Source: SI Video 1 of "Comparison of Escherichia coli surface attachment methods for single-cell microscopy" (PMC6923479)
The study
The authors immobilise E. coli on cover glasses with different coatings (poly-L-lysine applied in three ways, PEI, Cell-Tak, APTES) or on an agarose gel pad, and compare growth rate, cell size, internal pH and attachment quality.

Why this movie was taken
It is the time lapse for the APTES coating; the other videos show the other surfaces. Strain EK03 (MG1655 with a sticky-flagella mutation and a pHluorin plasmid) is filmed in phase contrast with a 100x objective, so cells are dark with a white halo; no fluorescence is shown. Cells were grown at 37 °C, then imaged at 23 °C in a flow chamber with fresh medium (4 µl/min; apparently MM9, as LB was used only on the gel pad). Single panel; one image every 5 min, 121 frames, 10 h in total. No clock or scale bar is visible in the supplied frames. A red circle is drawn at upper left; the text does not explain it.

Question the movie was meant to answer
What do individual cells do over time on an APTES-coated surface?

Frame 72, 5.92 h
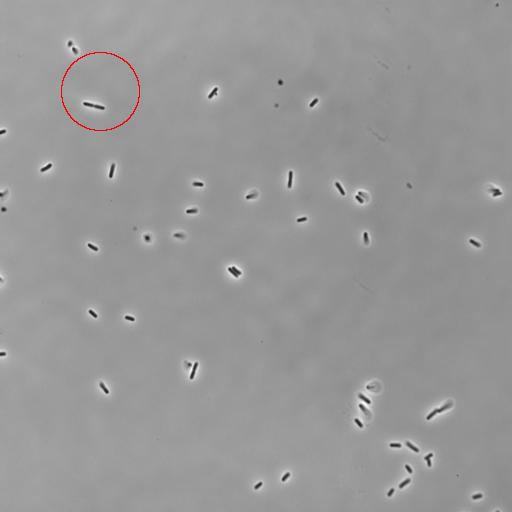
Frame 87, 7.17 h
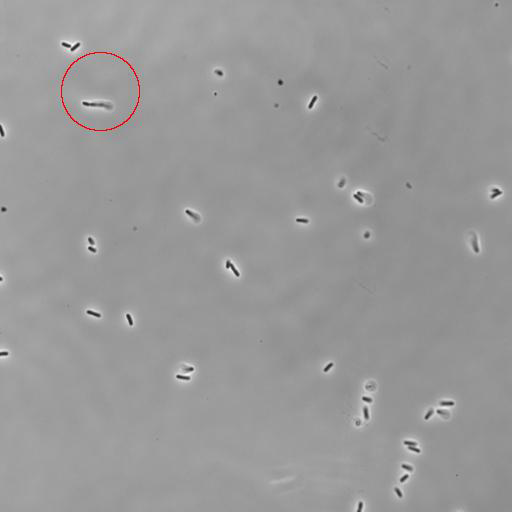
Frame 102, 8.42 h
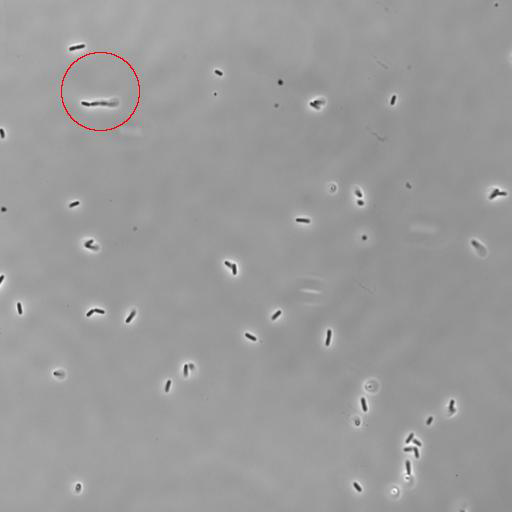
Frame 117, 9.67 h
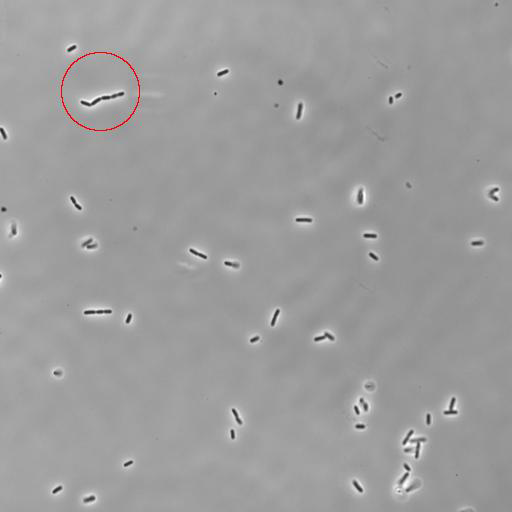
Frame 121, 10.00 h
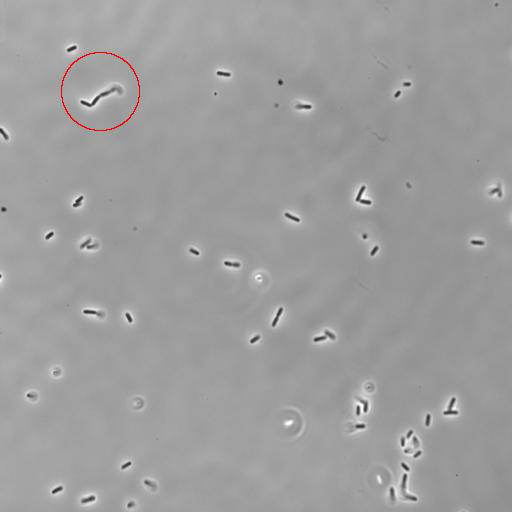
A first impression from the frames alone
Chaining appears to be acquired: two lineages that seem to have separated cleanly earlier later stop separating while continuing to grow. Frames: the mid-left site holds a long rod at 5.08 h and a short one by 5.42 h, consistent with complete division and loss of a daughter. From then on the body at that site lengthens, bends and straightens at internal joints, and is a three-segment chain by 9.67 h. The marked resident probably arose from a completed separation near 2.83 h, then lengthened about fourfold without parting. Known: septal amidases and their activators cut the last shared wall, and reduced activity gives chains without stopping growth. Inference: clean division earlier in the same lineages argues against a pre-existing separation mutant and for a time-, medium- or surface-dependent delay in cutting. An alternative is selection: cells whose daughters stay joined are the ones that survive on this surface, so chains accumulate among long-term residents.

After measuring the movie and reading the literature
Two bacteria divide but stay joined in chains
On a poorly sticking glass coating, two bacterial families, at least one of which had just split normally, stayed joined end to end while still growing, but neighbours kept splitting on schedule and one of the two chains soon began to break, so no change affecting all the cells is needed to explain it.

Two things cannot be tested here: whether the joints separate cytoplasms, and why they hold. There is no dye, reporter, sequencing or outflow sample. What follows concerns two bodies in one movie.

Cells on this coating grow from an anchor and usually lose the unanchored daughter to the flow, so a drop in length reports separation. At mid-left a newborn-size cell lands at frame 43, doubles, and halves between frames 64 and 65 at the same anchor. In the next cycle it pinches near frame 89, hinges, and grows from 8.7 to 30.2 px with a second joint. The circled cell probably came from a rod that became two at frame 35 and re-landed by 39, but another cell entered then. It grows fivefold to about four segments without parting. So the chaining is confirmed in 2 of 2, the earlier clean split firmly in 1 of 2. Growth is 0.004-0.005 per min, not below the paper's mean.

The mid-left chain begins to break: one segment leaves at 117-118. A third, shorter chain beside the dark dot lasted from about frame 31 to 54 and broke.

Is the whole field changing? In 67 filtered splits the joint-to-split delay was 25 min early and 20 min late. That test excluded long bodies, so I redid it: of 136 visible-joint runs, 12 exceeded 80 min, and by eye only 3 of those were chains, 8 being touching pairs. Only the two reported bodies reached 140 min. Medians by third of the movie were 40, 35 and 37.5 min. Against my reading, both long runs started after frame 40 (2 of 75 against 0 of 61), and bodies over 26 px rose late from 0.9% to 4.3%, although they were as common at the start. Two events cannot settle a trend. A general change is unsupported, not disproved.

I favour occasional slow separation in single lineages. A tip-to-tip adhesive link or a lineage-persistent state remains possible. The other coatings give no control, because sisters stick in place; long joined bodies were confirmed by eye in 2 of 5 movies.

The paper does not discuss chains in what I read; Figs 1, 2 and 4 and SI Fig. 1 do not plot them. Strings of K-12 cells in liquid are published, 9% with three or more cells, and more without flagella. EK03's sticky flagella might matter; untested. New is only the history: prompt separation, then long delay, in one firm and one probable lineage.

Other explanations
1) Time-, medium- or surface-dependent delay across the field (first reader's inference): about 8%. Against: no shift in joint-to-split delay or median joint run (40, 35, 37.5 min by third of the movie). For: both longest runs are late. A weak late effect on rare cells is not excluded. 2) Lineage-persistent or heritable slow-cutting state: about 10%. For: several joints in a row fail in the marked chain. Against: mid-left split cleanly one cycle before and loses a segment at 118. Not testable without recovery. 3) Sisters cut but held tip to tip by adhesive or flagellar material: about 15%; free ends swing and lift out of focus while the joint holds, which argues against surface trapping but not against a tip link. 4) Undivided filament: under 2% for deep, hinged joints; contrast 0.4-0.5 exceeds the 0.29 just before the same site's normal split. 5) Replacement at mid-left at 5.3 h: under 1%; for the marked cell, arrival from elsewhere at 35-39 is perhaps 20% and would remove its prior-separation claim. Selection (anchored chains keep their other members in view) is not exclusive; it may explain why chains are noticed late, untested.

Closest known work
PMC2818839, opened by keyword passages: K-12 BW25113 in liquid LB between cover slips forms end-to-end strings by growth; strings of 3 or more cells 9.0%, 16.5% in a flagellum-null strain; longest 9 and 16 cells; cells seen leaving a string. Authors propose a tip-to-tip link broken by Brownian motion and flagella. Same: unmutated or motility-only strains making strings that grow and break. Different: different strain, medium and no flow or APTES; in the passages read, no lineage is followed from a prompt separation into a chain. Left as new: that history in 1 firm and 1 probable lineage. Abstracts only, not opened: PMC5533458 (NlpD, amidase activation), PMC12440217 (SddA), PMC12288456 (DigH): genetic control of daughter separation. Other searches found nothing closer; the index matches titles and abstracts only.

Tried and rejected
Replacement at mid-left (rejected). Field-wide lengthening with time: not supported by delay or pre-split length, with a late rise in bodies over 26 px as the contrary sign. First delay measurement found to exclude long bodies by design and redone. Automatic chain counts per coating rejected as rates: the filter misses the marked chain after frame 96 and returns touching cells. V-shaped body at frame 1 judged two cells in contact, each dividing.

